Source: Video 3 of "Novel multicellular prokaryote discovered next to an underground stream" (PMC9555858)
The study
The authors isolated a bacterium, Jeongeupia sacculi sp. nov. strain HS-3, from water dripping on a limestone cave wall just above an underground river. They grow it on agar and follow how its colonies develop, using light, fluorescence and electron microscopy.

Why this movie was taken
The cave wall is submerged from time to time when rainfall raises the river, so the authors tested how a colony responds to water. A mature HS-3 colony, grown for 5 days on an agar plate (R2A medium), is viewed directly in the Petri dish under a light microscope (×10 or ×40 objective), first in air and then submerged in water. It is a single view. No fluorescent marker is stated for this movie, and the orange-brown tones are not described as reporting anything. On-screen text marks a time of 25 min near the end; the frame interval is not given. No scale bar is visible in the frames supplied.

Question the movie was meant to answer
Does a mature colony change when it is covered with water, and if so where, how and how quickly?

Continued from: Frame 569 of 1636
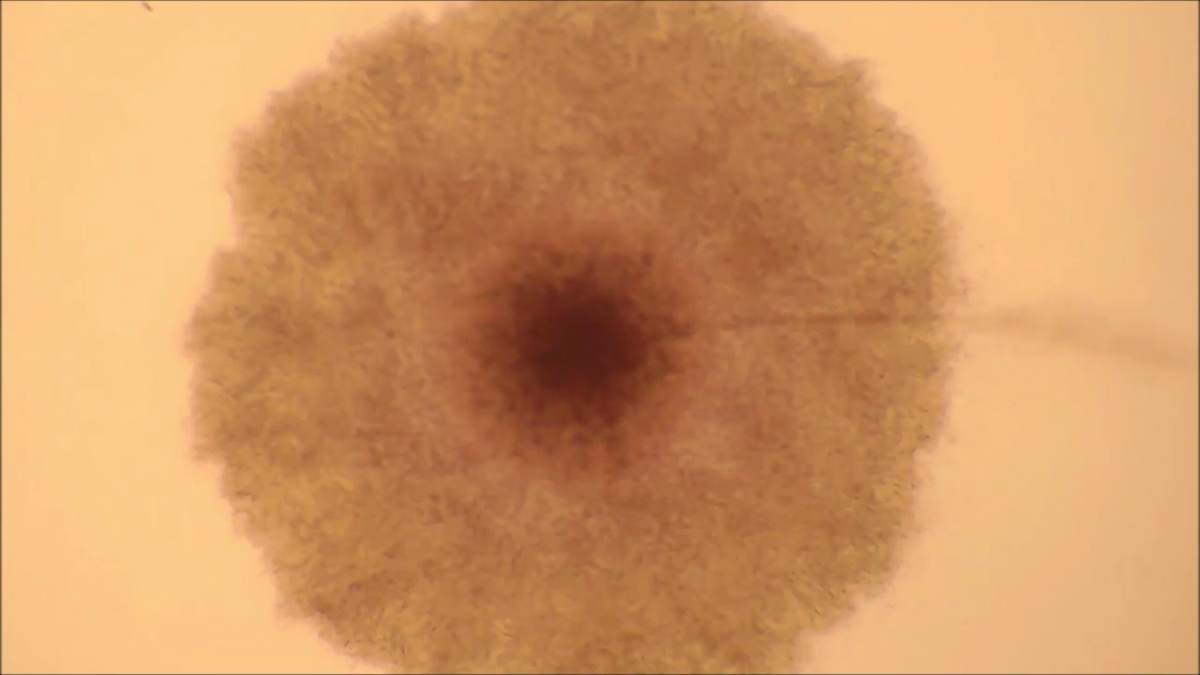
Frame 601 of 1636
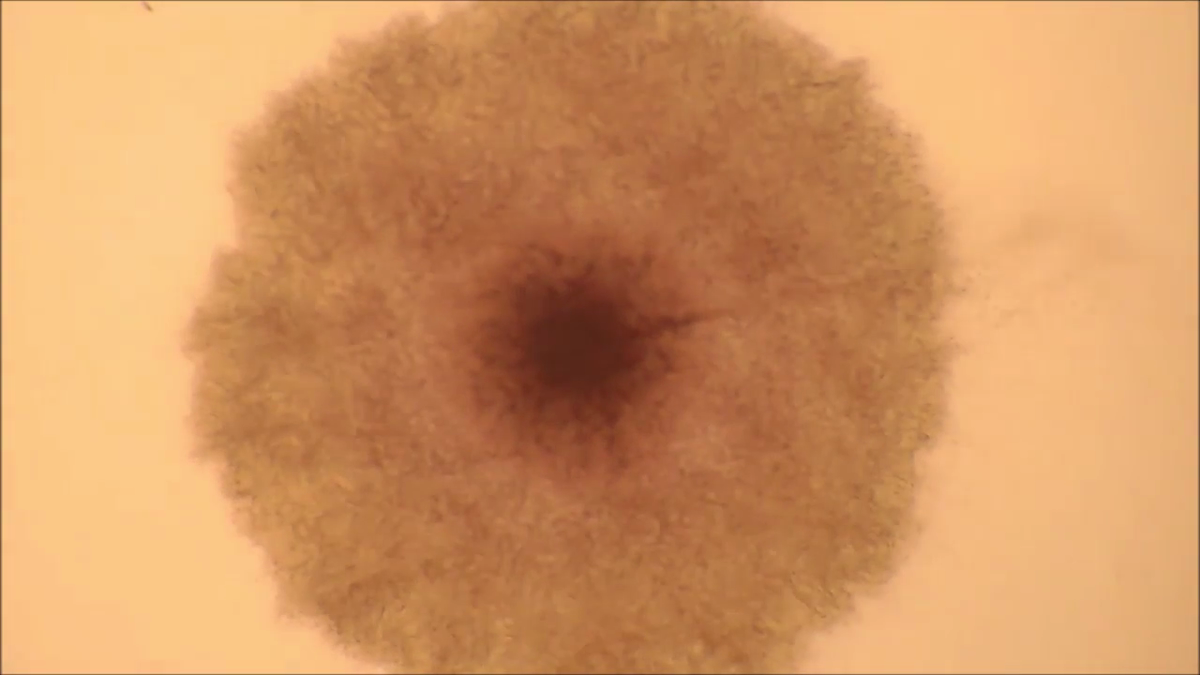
The core keeps discharging on the same flank, but the water now carries the material along a different path. Beyond the margin the plume swings steadily to one side, arches and disperses while the colony stays put, as expected if a shifting current is bending a suspended stream. Swimming cells would be less likely to turn together like this.

At the core, the stream's root becomes a short, dark spike that roughly doubles in contrast even as the far plume fades. The illumination changes during this interval and may exaggerate the fading, but it would not darken the root alone. The spike is therefore probably a fresh, dense batch of packed coccobacilli starting outward while an older, more dilute batch is swept away, which again points to uneven supply.

A second, fainter trail of fine specks now extends from the margin on this flank, below the main plume. It may be cells or small aggregates loosened from the rim, or settled stream material being swept away. The rest of the rim remains intact.

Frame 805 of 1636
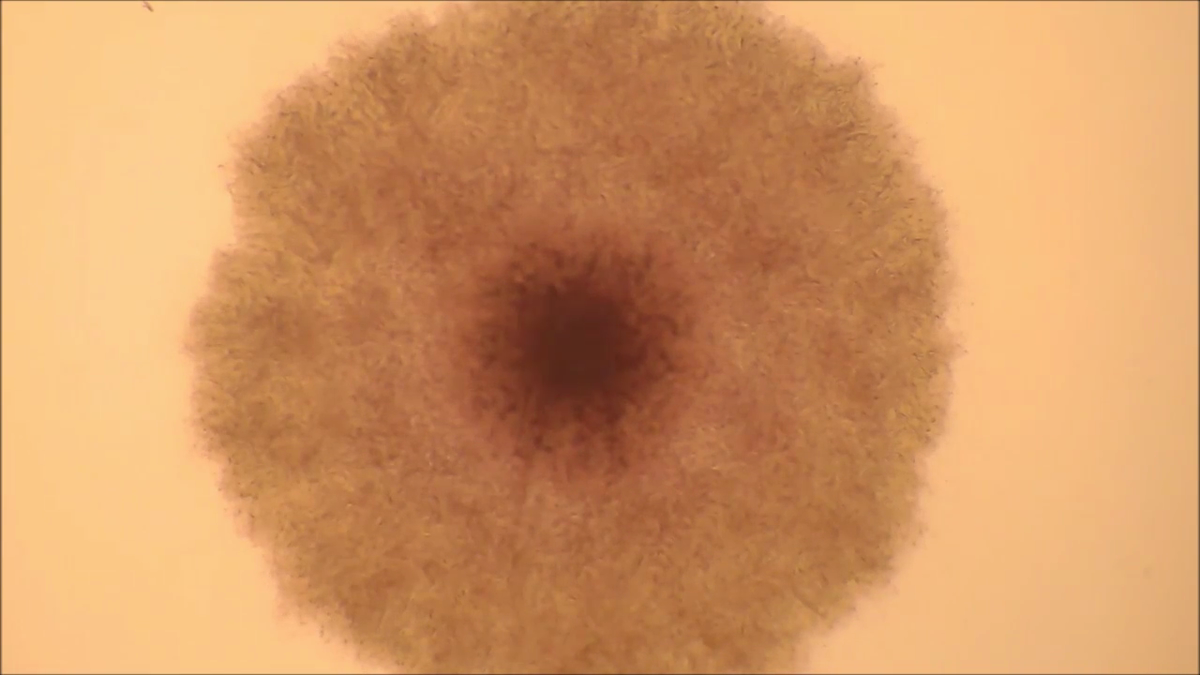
The core keeps releasing material while the water turns the stream round it. The strand first lengthens and swings a little farther the same way, reaching the margin. It then reverses: its far end draws back toward the core and thickens into a dark, hooked tip, still joined by a thin thread. This stub, rooted in the core, rotates round the core's edge and stretches out again as a diffuse stream from another side, more than a third of a turn from its farthest point.

The dark tip is therefore probably material piling up as the current slackens and reverses, rather than a separate cohesive batch. The unbroken rotation argues against a fixed outlet on one flank or several outlets opening in turn. It favours one source high on the core, whose coccobacilli become visible where the current carries them past the dark centre. A commentary on HS-3 describes release from a central pore [PMC9553208], which would fit, although no pore is resolved here.

By the end only a very faint stream can be made out, so supply is low or the stream is out of focus. The core stays dense. The rim keeps its place, but in sharper focus it looks bristly, with fine dark threads and a few specks just outside it. The fine trail at the margin is gone.

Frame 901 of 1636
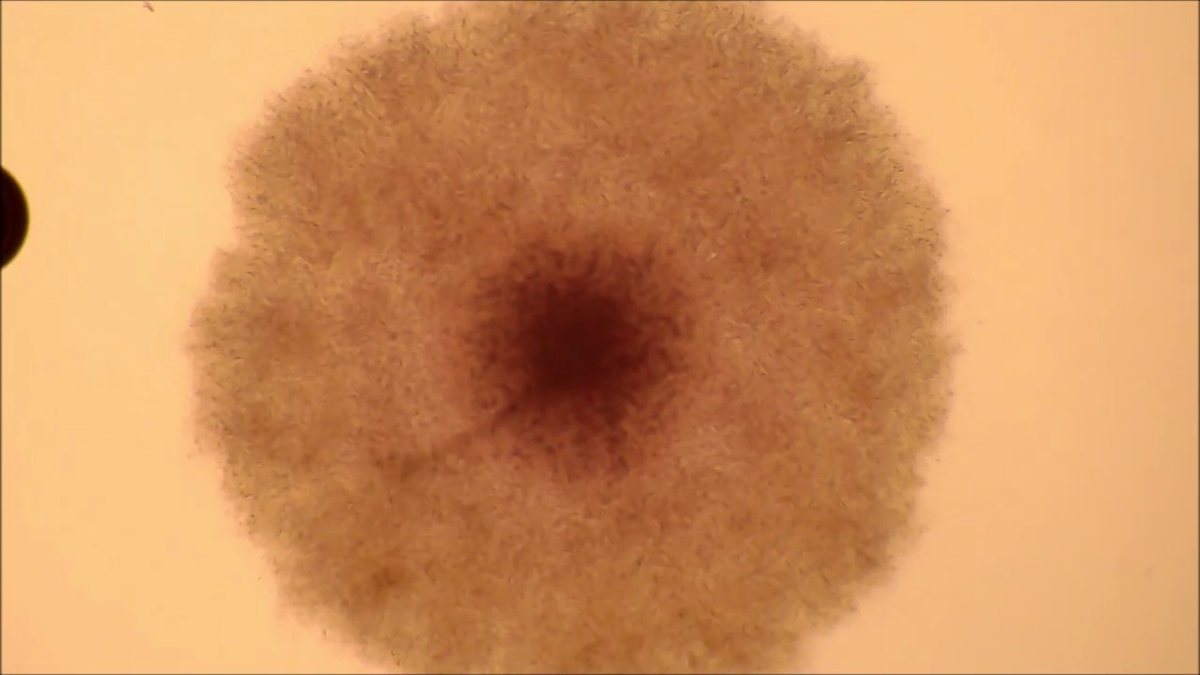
The core's discharge strengthens again after the faint flow that ended the last interval. First only a dilute streak lies between core and margin, still turning slowly in the same sense. A small dark clump then travels along that line partway to the rim, and a denser, tapered strand emerges from the core roughly behind it. A batch of packed cells leaving ahead of a more continuous stream would look like this, with coccobacilli still the likely cargo, though none are resolved.

The strand then swings to a new heading while its root stays near the same side of the core, which favours a turning current over new outlets opening. The clump moves outward but then nearly stops and does not swing with the strand; it may have settled on the colony or lie in slower water.

The dark, smooth-edged round body drifting in beyond the colony is probably an air bubble, not released cells. The rim keeps its outline, so loss remains confined to the core.

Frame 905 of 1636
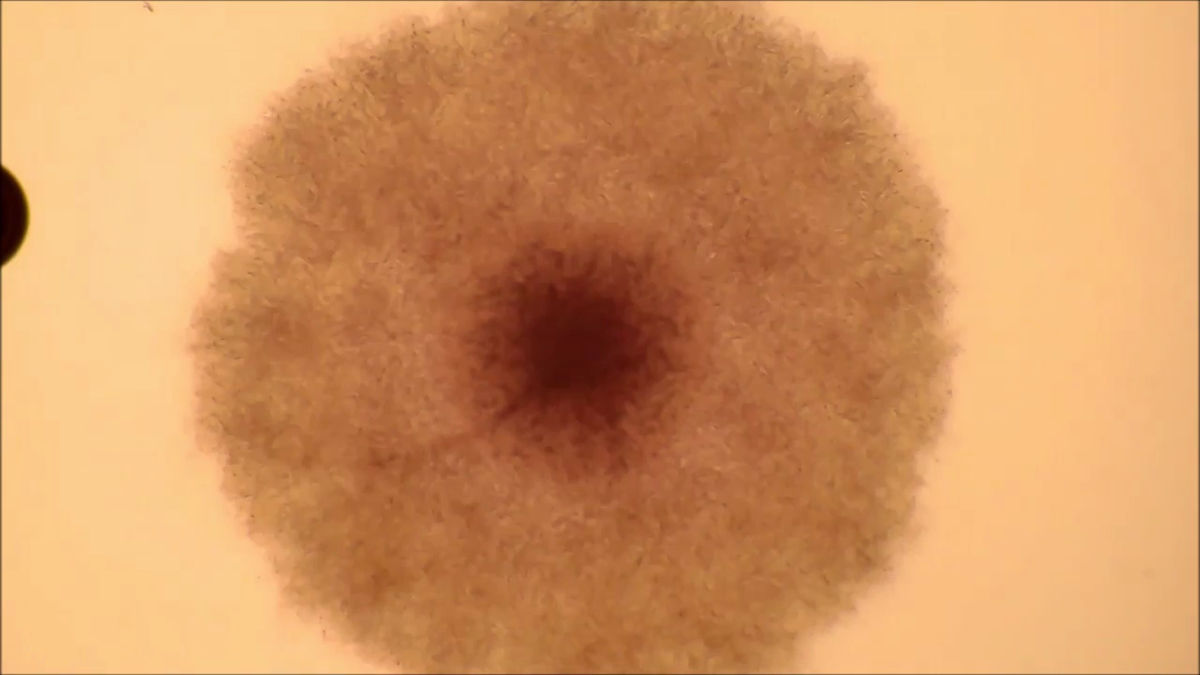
The colony holds its structure over what is probably only a couple of seconds of real time, and the core stays the only visible source of released material. The strand still leaves the same side of the core along nearly the same heading, so the current that swung it earlier has probably steadied for the moment. Its outer part looks paler while a short, dark root remains at the core's edge. This could mean that fewer cells, probably coccobacilli, are entering the stream, but the whole view also brightens slightly, including bare agar, so a lower supply is not established.

The opposite margin keeps each small projection and sheds nothing visible into the water. The peripheral layer therefore still holds together while the centre discharges. The interval is too short to show whether the core is being depleted.

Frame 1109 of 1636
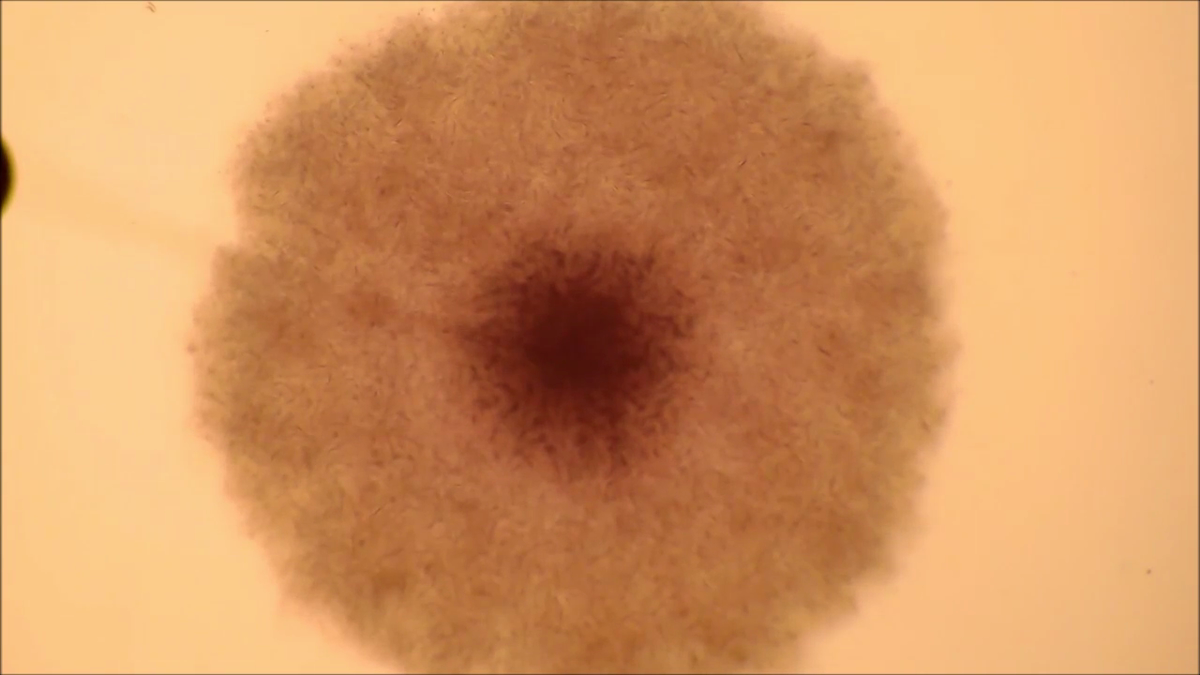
The core keeps releasing material while the current first stretches the stream and then turns back on it. The strand lies drawn out toward the margin, then its outer part darkens, kinks and spreads sideways both ways, and the whole strand shortens to a dense stub at the core's edge. Material, probably coccobacilli, seems to accumulate where slackening water no longer carries it off, so the thick patch need not be a separate batch. Detached remnants drift round below the core as a small patch and then a wisp before they vanish.

The stub then swings on round the core and a new stream draws out only about an eighth of a turn from the earlier heading. It crosses the margin near the notch and widens into a faint plume over bare agar. A smooth turn from stub to new stream favours one source high on the core swept by a changing current over several outlets.

The curved dark elements fringing the core stand out more, perhaps filaments or bundles exposed by loosening, but a focus shift could do the same. The core remains dense and slightly broader, and the rim keeps its outline, so the losses have not visibly depleted the centre or broken the surrounding layer.

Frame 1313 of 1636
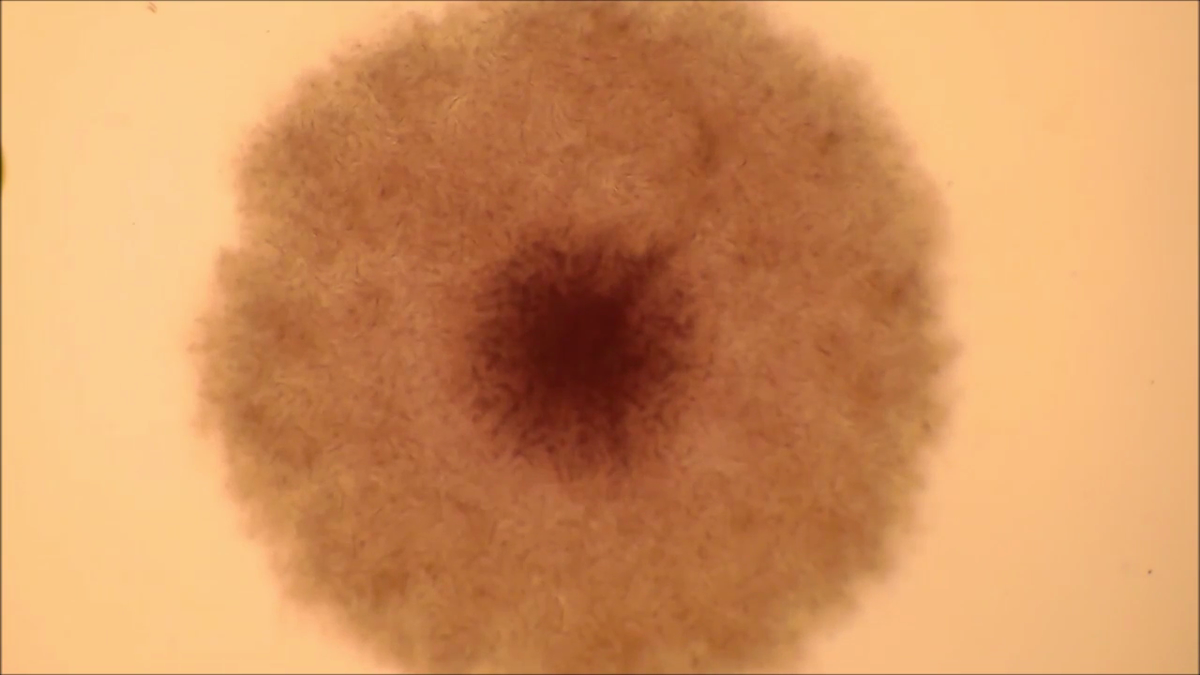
The core is still releasing material, and the outflow keeps turning around it, by about a third of a turn in this interval and always in the same sense. The stream that crossed near the notch first swings along the margin with a dense root at the core, then thins until it is barely detectable. A thin, hooked strand next stands out over an adjacent sector and shifts farther round. By the end, a short, dark spike juts from the core's edge with a detached curved patch beyond it.

This smooth rotation, with no jump across the faint phase, strengthens the case for one source high on the core swept by a turning current. The hook fits too: material shed earlier would keep the older heading while newer material follows the new one. The gap and detached patch suggest uneven release, probably of coccobacilli in matrix, though a stream out of focus could mimic the gap.

The core stays dense and even widens slightly, and the rim keeps its place, so the peripheral layer still holds and depletion is not visible.

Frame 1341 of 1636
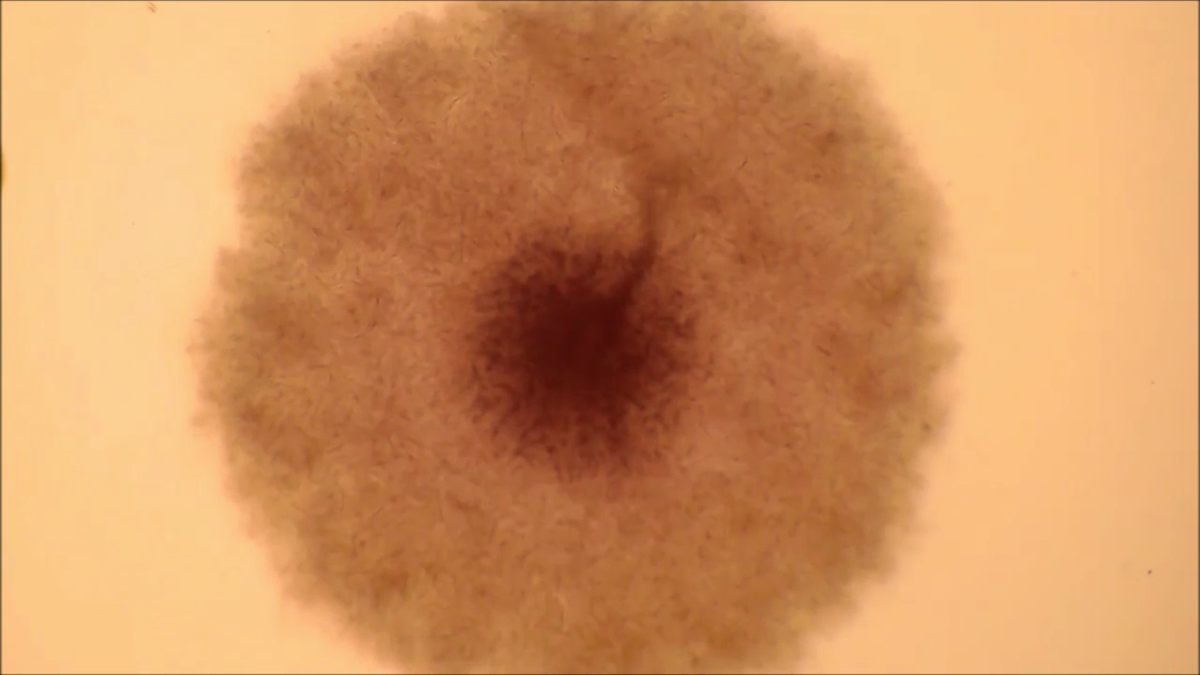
The core sends a fresh, denser supply into the water, so the outflow is still active. The short spike lengthens until it meets the curved patch beyond it, and the two become one strand that darkens and thickens from the core outward. The patch barely moves while this happens, so my earlier reading of it as a separately shed batch is probably wrong: it was more likely the bend of a stream whose inner part was sparse or out of focus. Supply still looks uneven, with coccobacilli in matrix the likely but unresolved cargo.

The strand then swings back toward the heading of its older outer plume, and its bend shifts with it as a faint, broad tail reaches toward the margin. The current therefore seems to waver rather than circle steadily. The root moves only slightly and appears to begin within the core's outline, which supports a source high on the centre. The surrounding layer keeps its form, and the core shows no visible depletion.

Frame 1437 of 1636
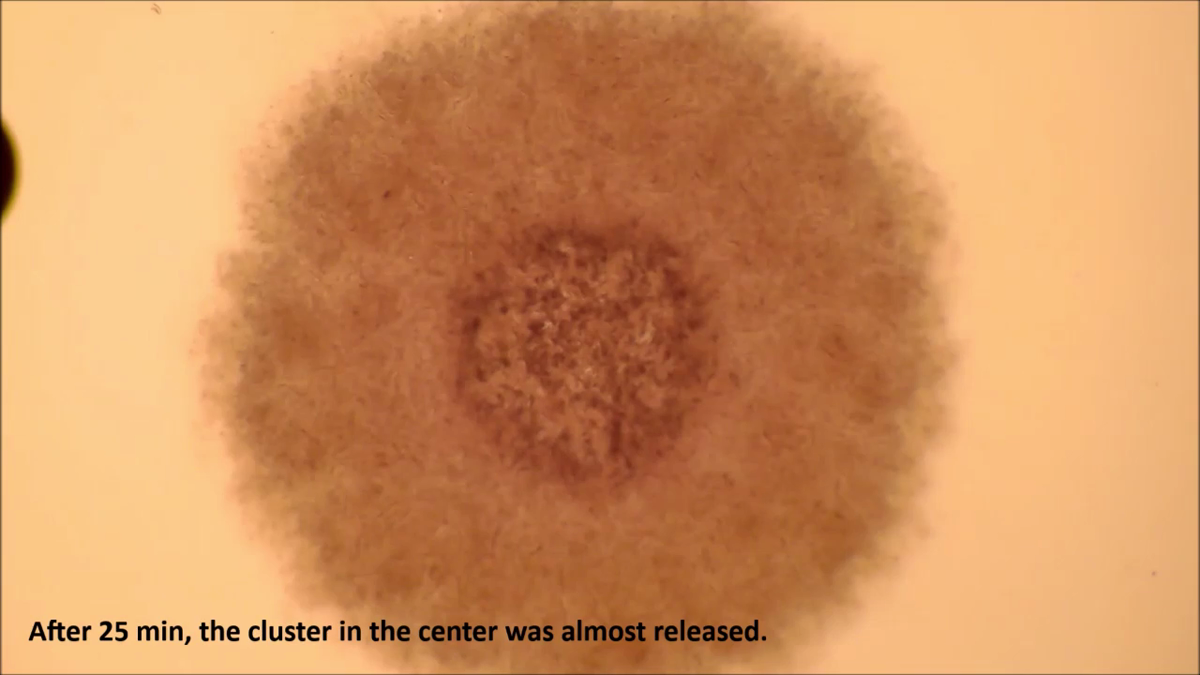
The colony has now emptied most of its centre into the water, so depletion is finally visible. The opaque core has become a mottled, rugged patch within roughly the same footprint, with dark remnants scattered inside and along its border, and no outflow strand remains. The on-screen text puts this at 25 min and calls the central cluster "almost released". A blank title card separates the two states. At usual playback rates the continuous footage covers only about 11 to 14 min after flooding, so roughly half the release, including the final emptying, is not shown.

The core's darkness therefore came mainly from material that could leave, which fits a thick pile of coccobacilli better than pigment fixed in the layer. My earlier notes finding no depletion probably missed gradual loss because the pile was too opaque to show thinning; it was still broadening just before the gap. The rough bed may be filaments and matrix left behind, with a few uncleared clumps.

The surrounding layer keeps its place and its notch, though its outermost fringe is now paler and more ragged. Flooding thus appears to split the community into a dispersing centre and a persistent, probably filamentous, periphery. Within 25 min, release of cells made beforehand is far likelier than new growth.

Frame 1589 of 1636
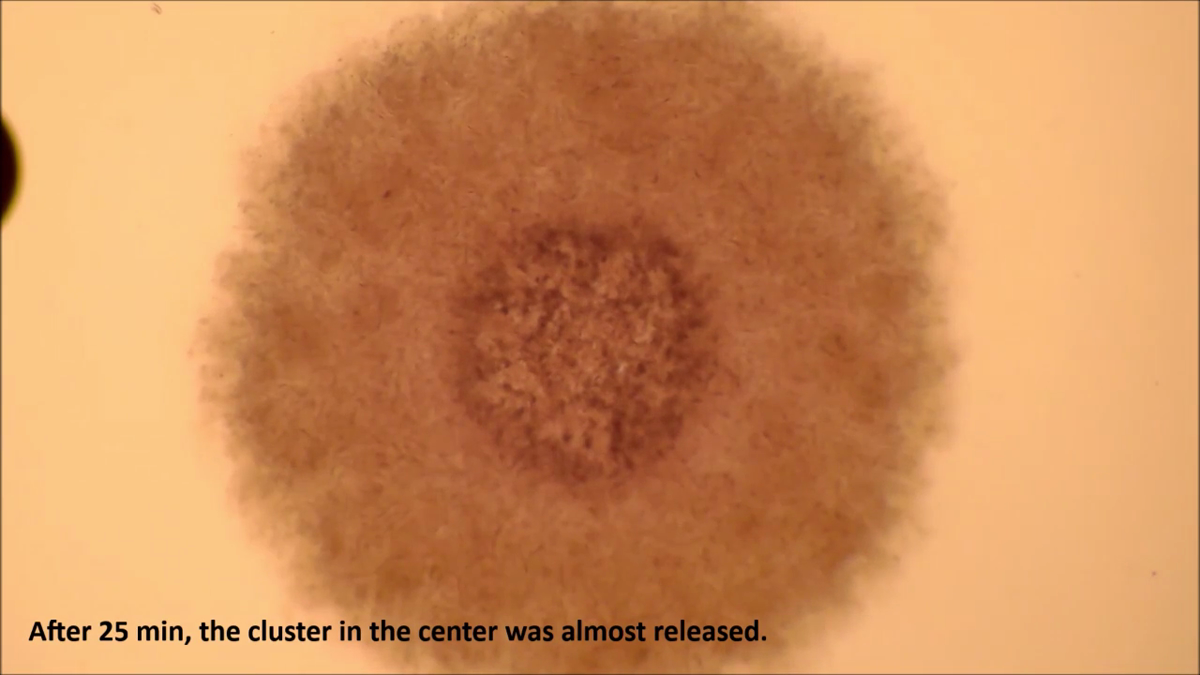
The emptied centre has nearly settled, though its remnants are probably still loosening. A faint, dark smudge gathers along one side of the core's border, briefly reaches a short way outward, then weakens without becoming a strand that crosses the colony. That could be a last trickle of coccobacilli in matrix, or a thin haze drifting over the bed. The middle of the bed pales from about 76% to 82% of the surrounding layer's brightness, mostly early in the interval, while its border changes little. Several small clumps change outline, and the peripheral streaks stay in place. Some residual material has therefore probably left the middle, although light or focus could contribute.

The contrast with the earlier dense streams suggests that the releasable supply is nearly spent rather than that the current has stopped. The core's footprint neither shrinks nor refills, and the lobed margin and its notch hold. What remains is probably a scaffold of filaments and matrix, still attached to the agar, that water alone does not disperse on this timescale.

